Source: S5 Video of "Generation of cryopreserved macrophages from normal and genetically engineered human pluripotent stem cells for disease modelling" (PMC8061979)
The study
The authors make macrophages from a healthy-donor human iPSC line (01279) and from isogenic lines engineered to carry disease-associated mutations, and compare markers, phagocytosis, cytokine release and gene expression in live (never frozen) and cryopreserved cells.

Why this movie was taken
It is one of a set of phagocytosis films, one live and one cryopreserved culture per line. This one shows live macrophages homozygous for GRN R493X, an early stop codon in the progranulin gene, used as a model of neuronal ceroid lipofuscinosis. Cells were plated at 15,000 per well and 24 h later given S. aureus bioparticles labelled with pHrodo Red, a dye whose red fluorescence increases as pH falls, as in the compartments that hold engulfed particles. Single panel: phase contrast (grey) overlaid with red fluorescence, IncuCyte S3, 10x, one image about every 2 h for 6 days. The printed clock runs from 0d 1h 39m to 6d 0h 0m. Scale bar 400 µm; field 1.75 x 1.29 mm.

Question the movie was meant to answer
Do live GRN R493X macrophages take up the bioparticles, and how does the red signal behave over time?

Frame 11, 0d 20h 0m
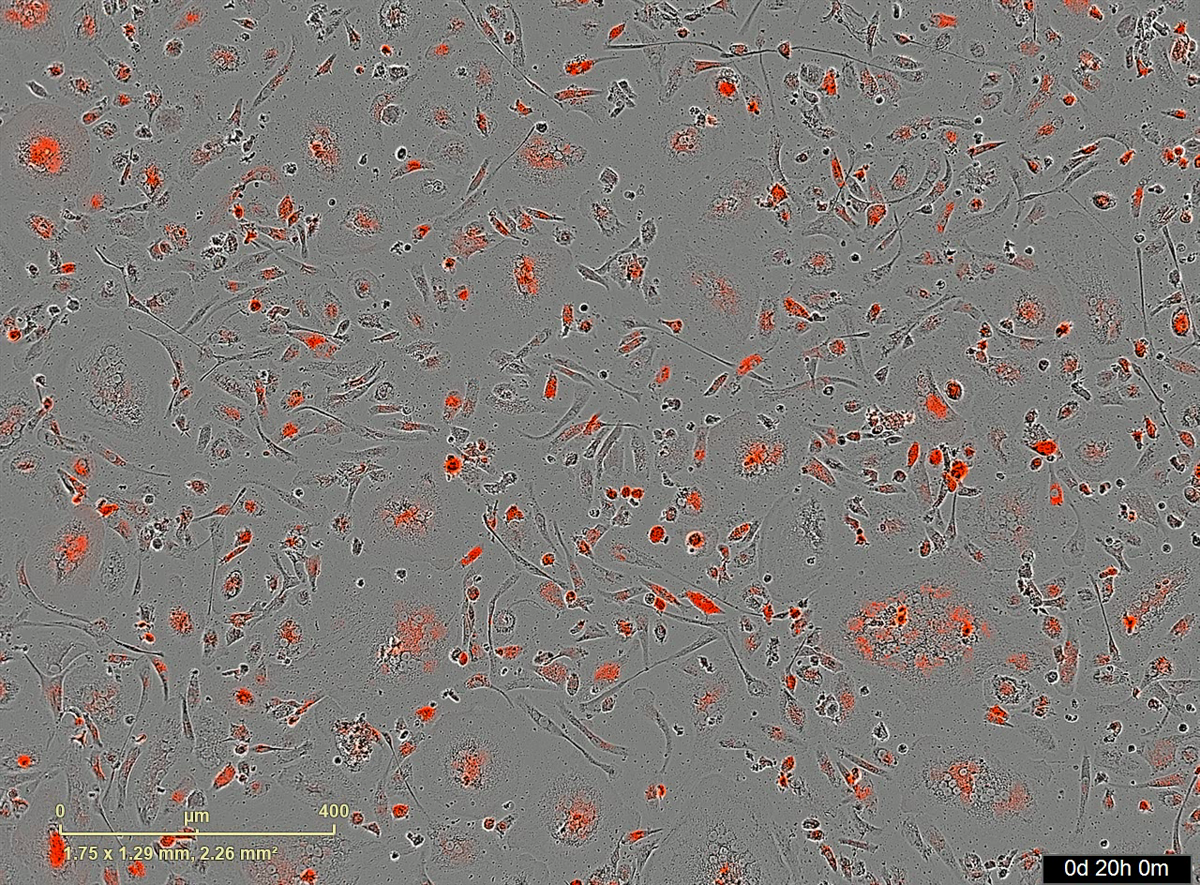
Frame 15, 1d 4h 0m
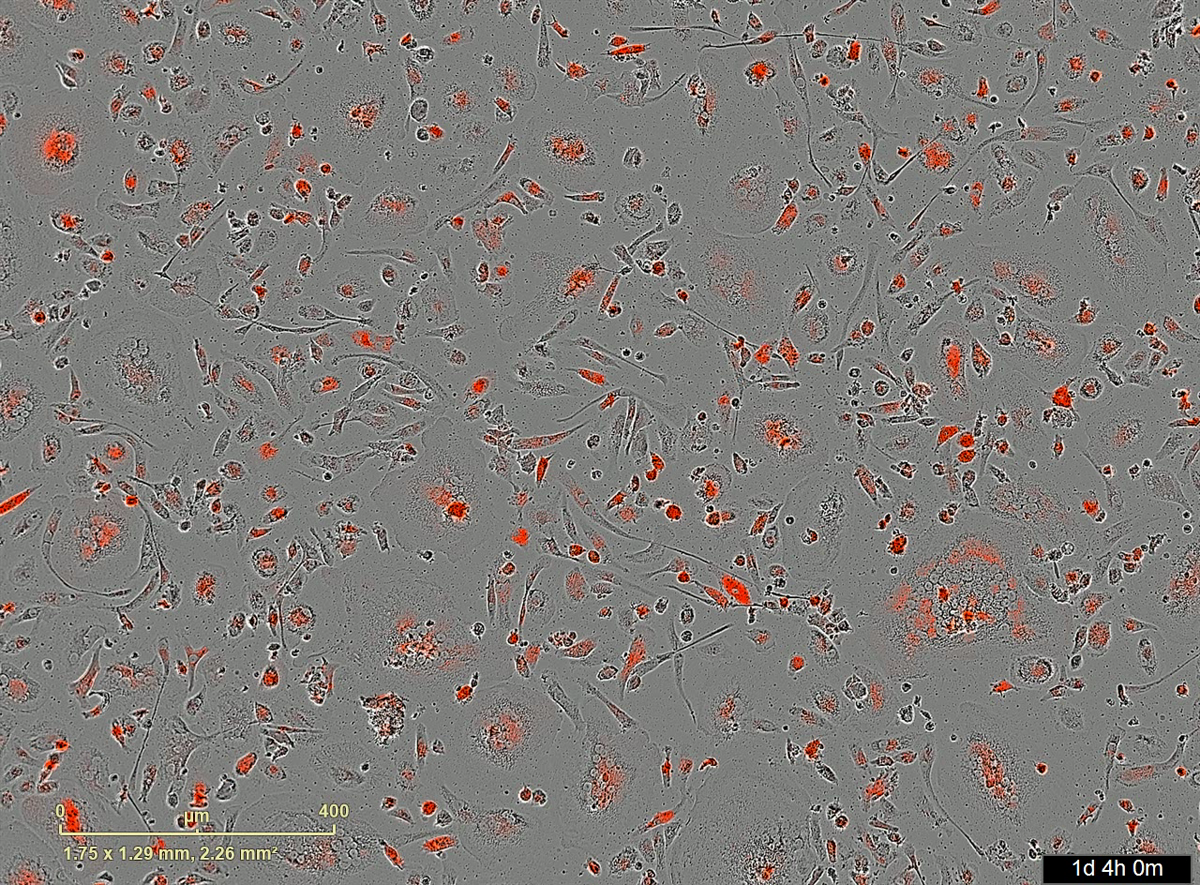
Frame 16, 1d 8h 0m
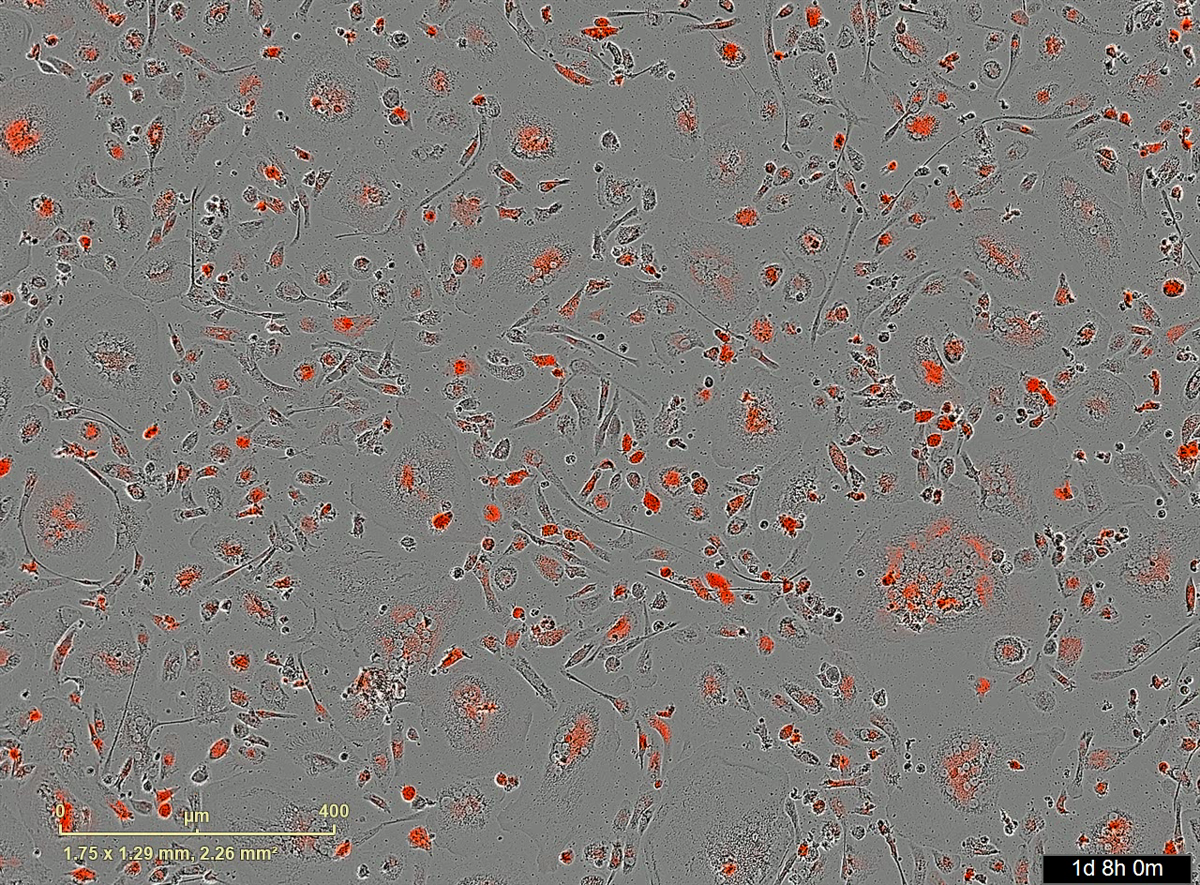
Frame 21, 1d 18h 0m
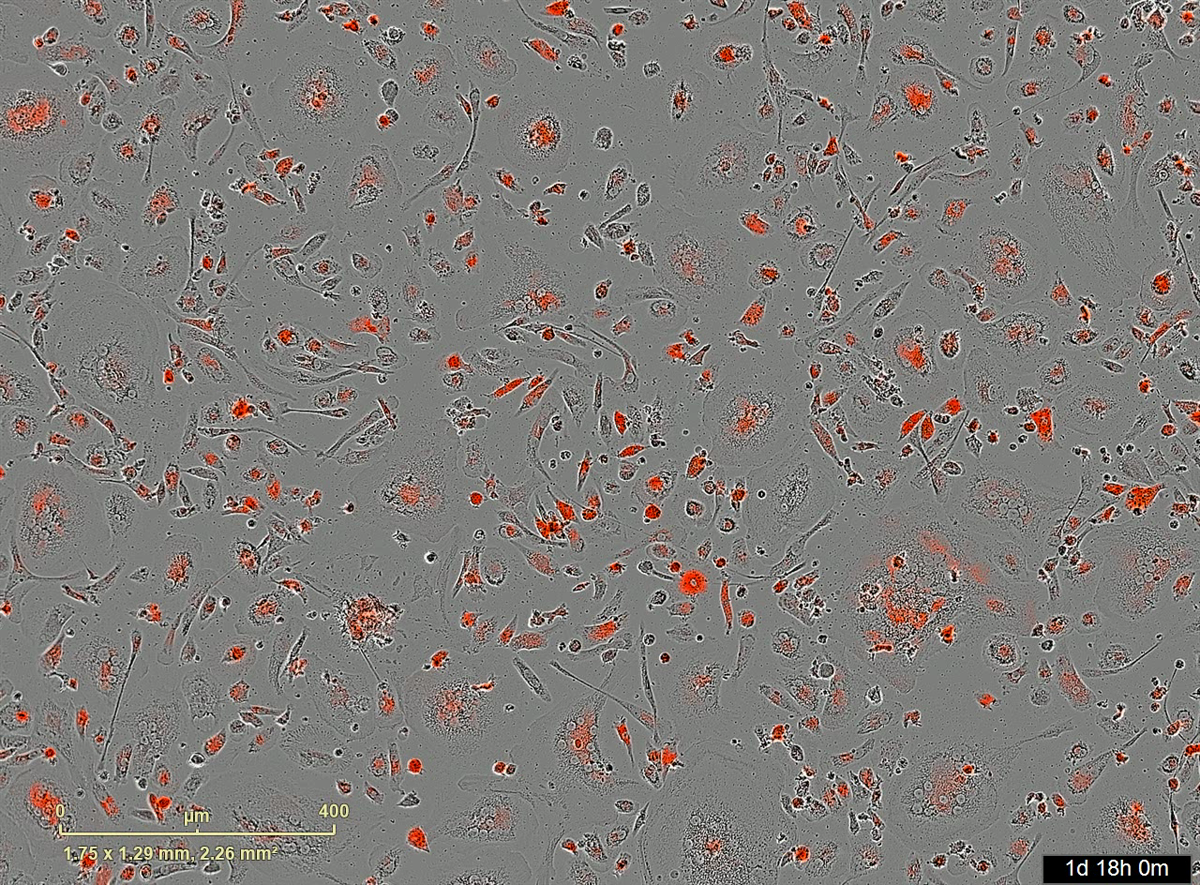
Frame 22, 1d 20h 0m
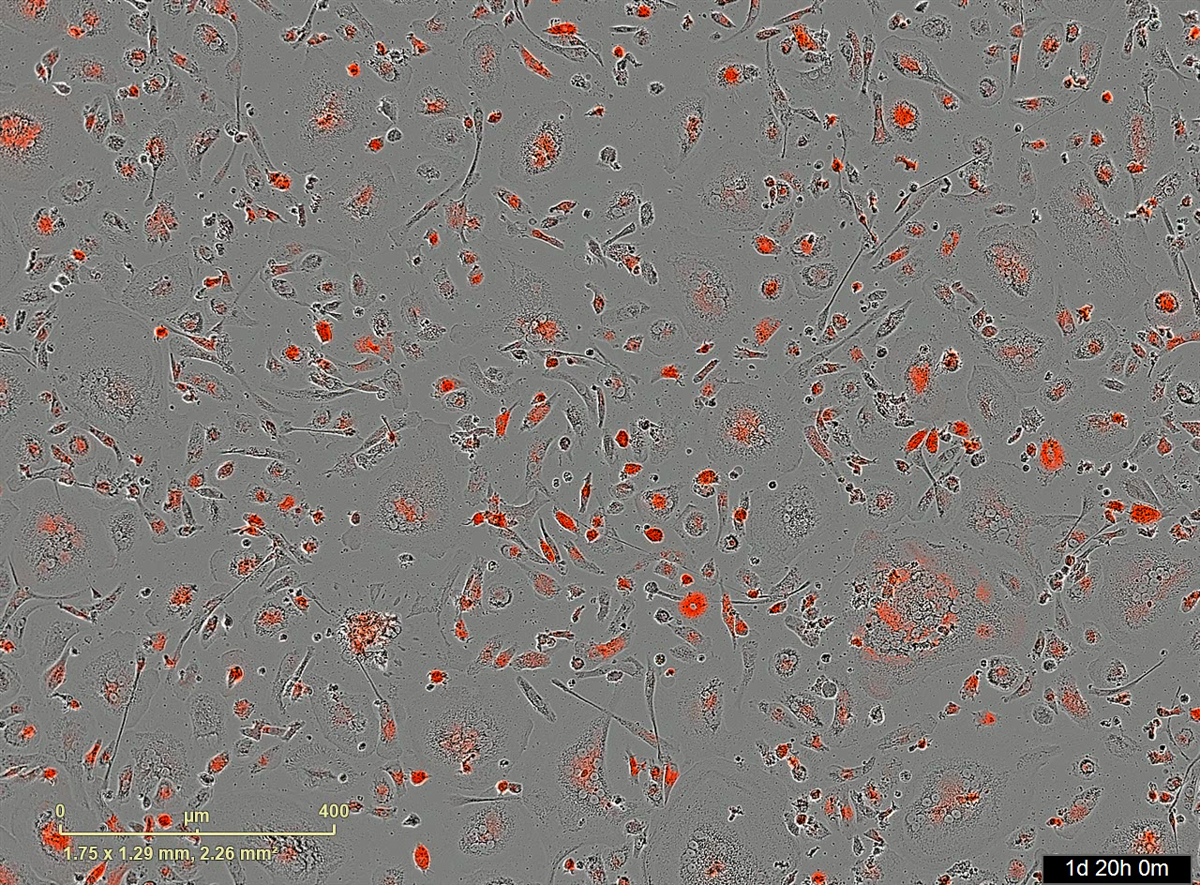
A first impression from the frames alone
The long plateau followed by decline could be continuing uptake balancing loss until particles run low. Seen (earlier measurements): pHrodo signal peaks near 16 h, stays within about 10% of that to 54 h, then falls to half by 120 h. Specks on open substrate were still present on day one but had thinned by over 40% by 68 h. Inference: if loss of acidic signal began early, a flat signal for nearly two days needs replenishment, so the decline may begin when supply falls and not when digestion switches on. The alternative is a real delay in loss, such as slow degradation, late pH rise or late cell death. These give opposite readings of lysosome function in progranulin-deficient cells, and the notes do not separate them.

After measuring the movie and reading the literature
Two-day red plateau is probably display scaling
In this film the red signal seems to stay flat from 16 to 54 hours and then halve, but its red display is probably rescaled over time: the authors' own calibrated curve is still rising to about 50 hours, levels off while free particles thin out, and then falls only slowly.

GRN R493X macrophages in this film engulf bioparticles and turn red. The first reader's numbers can be reproduced in the displayed pixels: red peaks at 16 h, is 88% of peak at 54 h and 50% at 120 h, and specks on open substrate fall 54% from 24 to 68 h. The question is whether the red curve is biology.

Two limits come first. Washout, uptake block and raw red images, which would settle it, are not available. And a test of local supply that any whole-frame gain cannot affect was null: tiles richer in specks did not gain share of red in the main movie (0 of 3 intervals), and the only 2 of 36 tests at p<0.05 over six movies had the opposite sign. Migrating cells blur such a test, but it lowers my confidence in the supply idea to about even.

The two-day plateau is probably display scaling. The authors' calibrated curve rises from 0.57 to 1.57 million units between 16 and 50 h, stays near 1.6 to about 100 h, and ends at 1.26. In the film the brightest pixel is pinned at 226-242 in 72 of 72 frames without the pile-up that clipping would give; this holds in 5 of 6 movies. Red haze on empty substrate fades in 6 of 6, and in the four live lines in order of plotted brightness. Exceptions matter: SNCA live is clipped, 01279 live does brighten with its plot, quadrants flicker together only weakly, and the plot averages three runs. The rescaling is inferred.

Phase contrast does not depend on the red scale. In this one field speck excess stays high for a day, is half gone by 44 h and three quarters gone by 58 h, about when the calibrated curve levels. A model with speck-driven uptake and one slow loss from time zero fits that curve to 1.9-2.5%; no loss misses by 10-13%. Loss from 40, 60 or 80 h fits equally well. So supply falling during levelling is compatible, no late switch is required, and the two readings stay unseparated. There is no flat phase from 16 h that demands replenishment.

The cause of the late fall is untested. Cell area shrinks about 20% from 60 to 144 h, close to the plotted 23%. Nothing ties it to progranulin: cryopreserved GRN and isogenic curves nearly coincide. Published Grn-null macrophages retain cargo after washout (PMC11136665), and a pHrodo S. aureus plateau to 24 h is known (PMC5012892). The useful outcome is a warning against reading intensity from these overlay films.

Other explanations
1. True balance of uptake and loss from 16 to 54 h, display fixed: about 7%. For: movie pixels. Against: plot rises 2.75-fold from 16 to 50 h; the supply model fits the movie curve badly (27-38% rms).
2. Display fixed, plot under-reports dim signal because of its intensity threshold: about 8%. For: such a mask is described. Against: hard to square with a 2.75-fold rise after 16 h while bright pixels become fewer.
3. Haze is unbound dye or floating particles that clear: could contribute; about 10% as sole cause of the haze. Against: clearing order follows brightness in 4 of 4 live lines.
4. Delayed loss (late degradation or pH rise): not separable for onset up to about 80 h. In both cryo lines fitted, onset at 80-100 h fits slightly better (1.3-2.1%) than onset at zero (2.6-3.0%), which favours this rival there.
5. Cell loss or retraction: likely contributor. Segmented cell area is 0.317, 0.283, 0.254 and 0.223 of the field at 16, 60, 120 and 144 h, about 20% down from 60 to 144 h; plotted signal falls about 23% from 66 to 142 h. Death was not measured.
6. Progranulin-specific lysosome change: not supported and not tested. Cryo GRN and isogenic cryo 01279 plotted curves nearly overlap. Live GRN does lose more than live 01279 (about 23% against 13%, read by eye), but 01279 cell area grows meanwhile.

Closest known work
Nearest: PMC5012892 (opened by passages): IncuCyte pHrodo assay in mouse BMDMs; S. aureus signal plateaus at 4-5 h and stays constant to 24 h. Same: assay and a plateau. Differs: mouse, 24 h, 200 ug/ml, no progranulin mutation; no speck count seen.
PMC11136665 (opened by passages): Grn KO mouse macrophages accumulate apoptotic cells, retain cargo 16 h after washout and acidify less. Differs: efferocytosis, with the washout this movie lacks.
PMC11710039 (opened, abstract only): lysosomal alterations in Grn KO myeloid cells; no bioparticle kinetics.
PMC6123925 (not opened, search result): lysosomal maturation deficits in Grn KO microglia.
Left as new: only the speck-depletion timing in one field and the warning about display scale; no new biology is established.

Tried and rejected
Local supply test in 24 tiles: null in the main movie; 2 of 36 tests at p<0.05 over six movies, both opposite in sign. Quadrant co-fluctuation: weak, does not support abrupt rescaling. Constant bright tail as a general signature: holds for the main movie but not for all, so replaced by pinned maximum without pile-up, which fails in SNCA live. First speck mask left 7% of ground open and was replaced. Speck red contrast as an internal standard: near zero, unusable. A parallel run printed no measurements. Speck drop from 24 to 68 h is weaker in 01279 live (17%) and SNCA live (38%) than in the other four (52-58%), and SNCA specks rise to 24-26 h before falling, so speck count is not a pure supply measure. 01279 live, SNCA and MECP2 were not fitted.

